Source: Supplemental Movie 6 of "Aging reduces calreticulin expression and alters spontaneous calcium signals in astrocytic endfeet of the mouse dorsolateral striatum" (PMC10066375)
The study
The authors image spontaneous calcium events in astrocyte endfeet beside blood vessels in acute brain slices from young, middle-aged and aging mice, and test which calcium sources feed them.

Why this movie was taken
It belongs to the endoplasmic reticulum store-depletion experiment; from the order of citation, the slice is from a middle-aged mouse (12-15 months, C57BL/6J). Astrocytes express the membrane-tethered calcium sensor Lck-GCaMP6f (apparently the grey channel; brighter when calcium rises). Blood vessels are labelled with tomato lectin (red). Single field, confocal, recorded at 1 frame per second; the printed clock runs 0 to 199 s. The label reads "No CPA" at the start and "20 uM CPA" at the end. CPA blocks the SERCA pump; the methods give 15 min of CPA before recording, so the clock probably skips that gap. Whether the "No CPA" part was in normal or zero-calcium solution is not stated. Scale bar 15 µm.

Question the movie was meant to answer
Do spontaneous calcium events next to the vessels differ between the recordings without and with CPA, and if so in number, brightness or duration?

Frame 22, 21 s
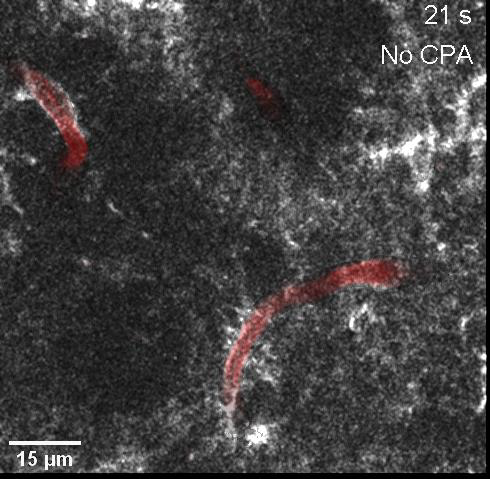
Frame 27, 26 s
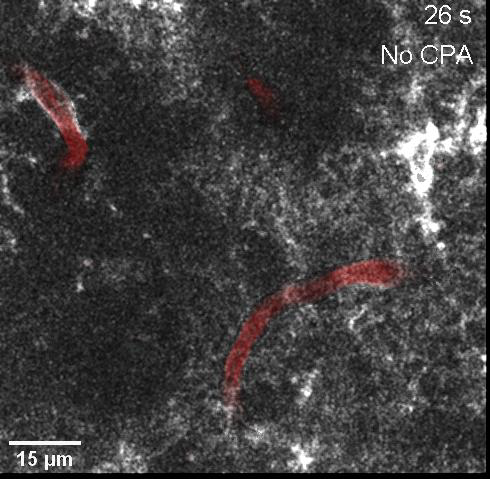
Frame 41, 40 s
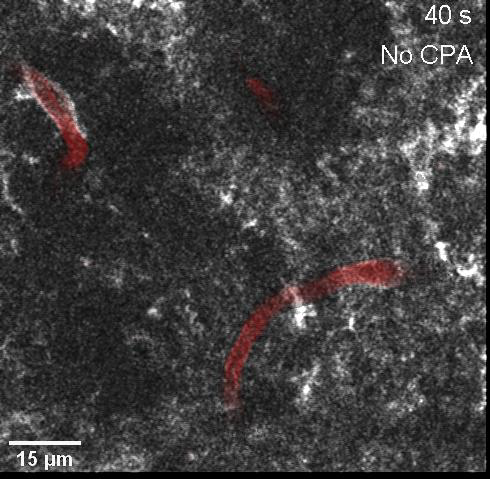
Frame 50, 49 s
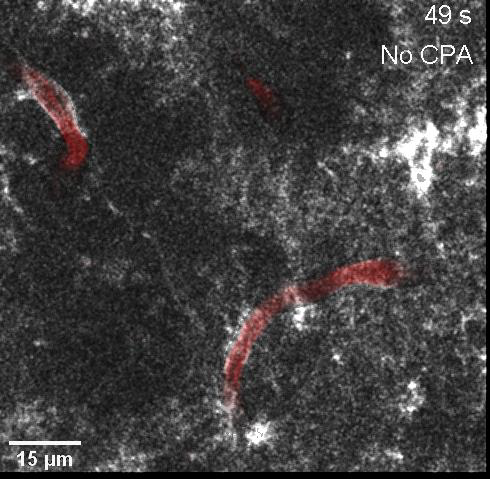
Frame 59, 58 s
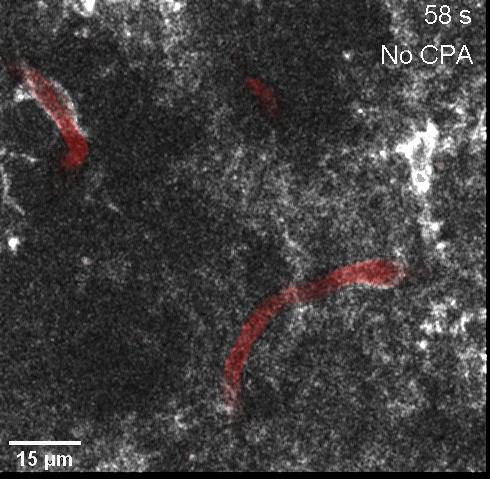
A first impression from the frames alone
Two distant astrocyte sites fire nearly in step for three cycles. Seen: the patch past the lower capillary end is bright at about 21-22, 48-51 and 74-79 s and dim in the sheet frames between. The branched astrocyte's side branches and soma light up at about 21-22, 46-49 and 77-80 s. Both sites repeat about every 25-32 s, within about 3 s of each other, with no signal visible travelling between them. My earlier notes called the lower end independent of the soma. That holds for the flank events at 64 and 98 s, but not for this patch. Inference: a shared drive (neuromodulator or local network activity) or gap-junction coupling could pace both sites. Alternatively, both are branches of one cell joined out of plane. Three coincidences picked afterwards could still be chance.

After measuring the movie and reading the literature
Two astrocyte sites flash together; no link shown
Two spots about 65 micrometres apart in one mouse brain slice brightened within about 4 seconds of each other three times out of three in 100 seconds, but which came first changed, and a figure that appears to show the same field catches them in a different order, so a shared pacemaker is not shown and chance is the likeliest, though untested, explanation.

The question of why the two sites agree cannot be settled here: a long recording, blockers or a dye fill are needed, and both sites fall silent in CPA. What can be settled is whether they agree, and how steadily.

Astrocytes in slices flash with calcium spontaneously, many about every half minute. A patch below one end of a capillary rises at frames 19.4, 48.4 and 75.2. The branched astrocyte beyond the other end rises at 22.3, 47.8 and 79.4 in its soma and 18.6, 46.5 and 76.3 in its left branch. So 3 of 3 patch events have a partner within 4.3 s, about 65 µm away. No wave crosses the gap, and flat control regions argue against artefact.

The agreement is not steady. The soma follows in two cycles and leads in one, and the right branch leads by 8.7 s in one. The astrocyte's upper endfoot is also lit at frames 1-9 while the patch stays dark through frame 18, although an earlier patch event could have been missed. The paper's Fig. 2a appears to show this same field at another time: the upper endfoot is bright first and the patch lights after it fades. In the movie that order occurs 0 times and the opposite order in all three cycles. The lag therefore varies, if the match by eye is right; it rests on three stills that do not include the soma.

Is it more than chance? For this pair alone, random shifts match 3-5% of the time and simulated equal rhythms 2-7%, which goes against chance. The pair was picked afterwards, however: among 38 far pairs in this movie, 0.56 matches are expected and two are seen, both from the same two domains. Over six movies, 2 of 1426 far pairs match against 2.65 expected. A block-based count shows an excess in this movie (24 against 7.0) and in Movie 3 (11 against 1.0), but blocks in one cell are not independent. The Movie 3 excess is one pair, 49 µm apart, while nearer sites there run out of phase.

I favour coincidence of two similar rhythms (about 60%), with weak intermittent coordination next (about 27%). The nearest paper I opened, PMC3893197, already reports synchrony among striatal astrocytes and neurons in slices of young mice. What remains new is one unproven example beside a vessel in a middle-aged slice. The source paper does not analyse timing between sites.

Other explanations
1. Weak, intermittent coordination (shared modulator, network activity, gap junctions), about 27%. For: the 2-7% single-pair probability, the block excess in 2 of 6 movies, published synchrony in striatal slices. Against: order swaps, Fig. 2a order, pooled sites at chance, other sites not clearly recruited. Cause untested.
2. One astrocyte joined out of plane, about 8%. For: a single optical plane cannot exclude it. Against: 65 µm exceeds the usual territory radius (established knowledge); no dye fill.
3. Signal relayed along the capillary, about 2%. Against: silent gap in 3 of 3 cycles, and the upper endfoot lights last.
4. Imaging artefact, under 3%. Against: flat control regions and asynchronous neighbours.

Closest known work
Nearest: PMC3893197 (opened). Striatal slices, P10-28 mice: slow store- and mGluR5-dependent oscillations in astrocytes and putative neurons, with multicellular synchrony above Monte Carlo chance, reduced by TTX. Same: striatal slice, store-dependent, repeated coincidence. Differs: young mice, whole-cell signals over >1000 s, no endfeet. Left as new here: only one example of a perivascular patch and an astrocyte coinciding in a middle-aged slice, not shown to exceed chance.
PMC2424136 (opened): cortical astrocytes in vivo; 382 of 2662 active pairs significantly synchronised, and these lie closer together than other pairs. Differs: region, in vivo.
PMC387267 (abstract only): coordinated events among cortical astrocytes in vivo. PMC5519671 (abstract only): extensive astrocyte synchrony with slow waves.

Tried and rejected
- Zero-lag trace correlation: soma r = 0.21, 29% of shifts as good; left branch r = 0.51 (3%) and right branch r = 0.43 (5%) are higher and go against chance.
- Onset-derivative correlation: at its floor (0.09) for soma and branches, too coarse to decide.
- Kymographs for a hidden wave: none.
- Whole-field recruitment: weak, fraction 0.10.
- Search for the Fig. 2a order in the movie: 0 hits; positive control found in 3 of 3 cycles.
- Test under CPA: impossible, both sites silent.
- Fig. 4a trace against this field: inconclusive.
- The site survey missed the Movie 3 pair that the block survey found, so neither survey is complete.

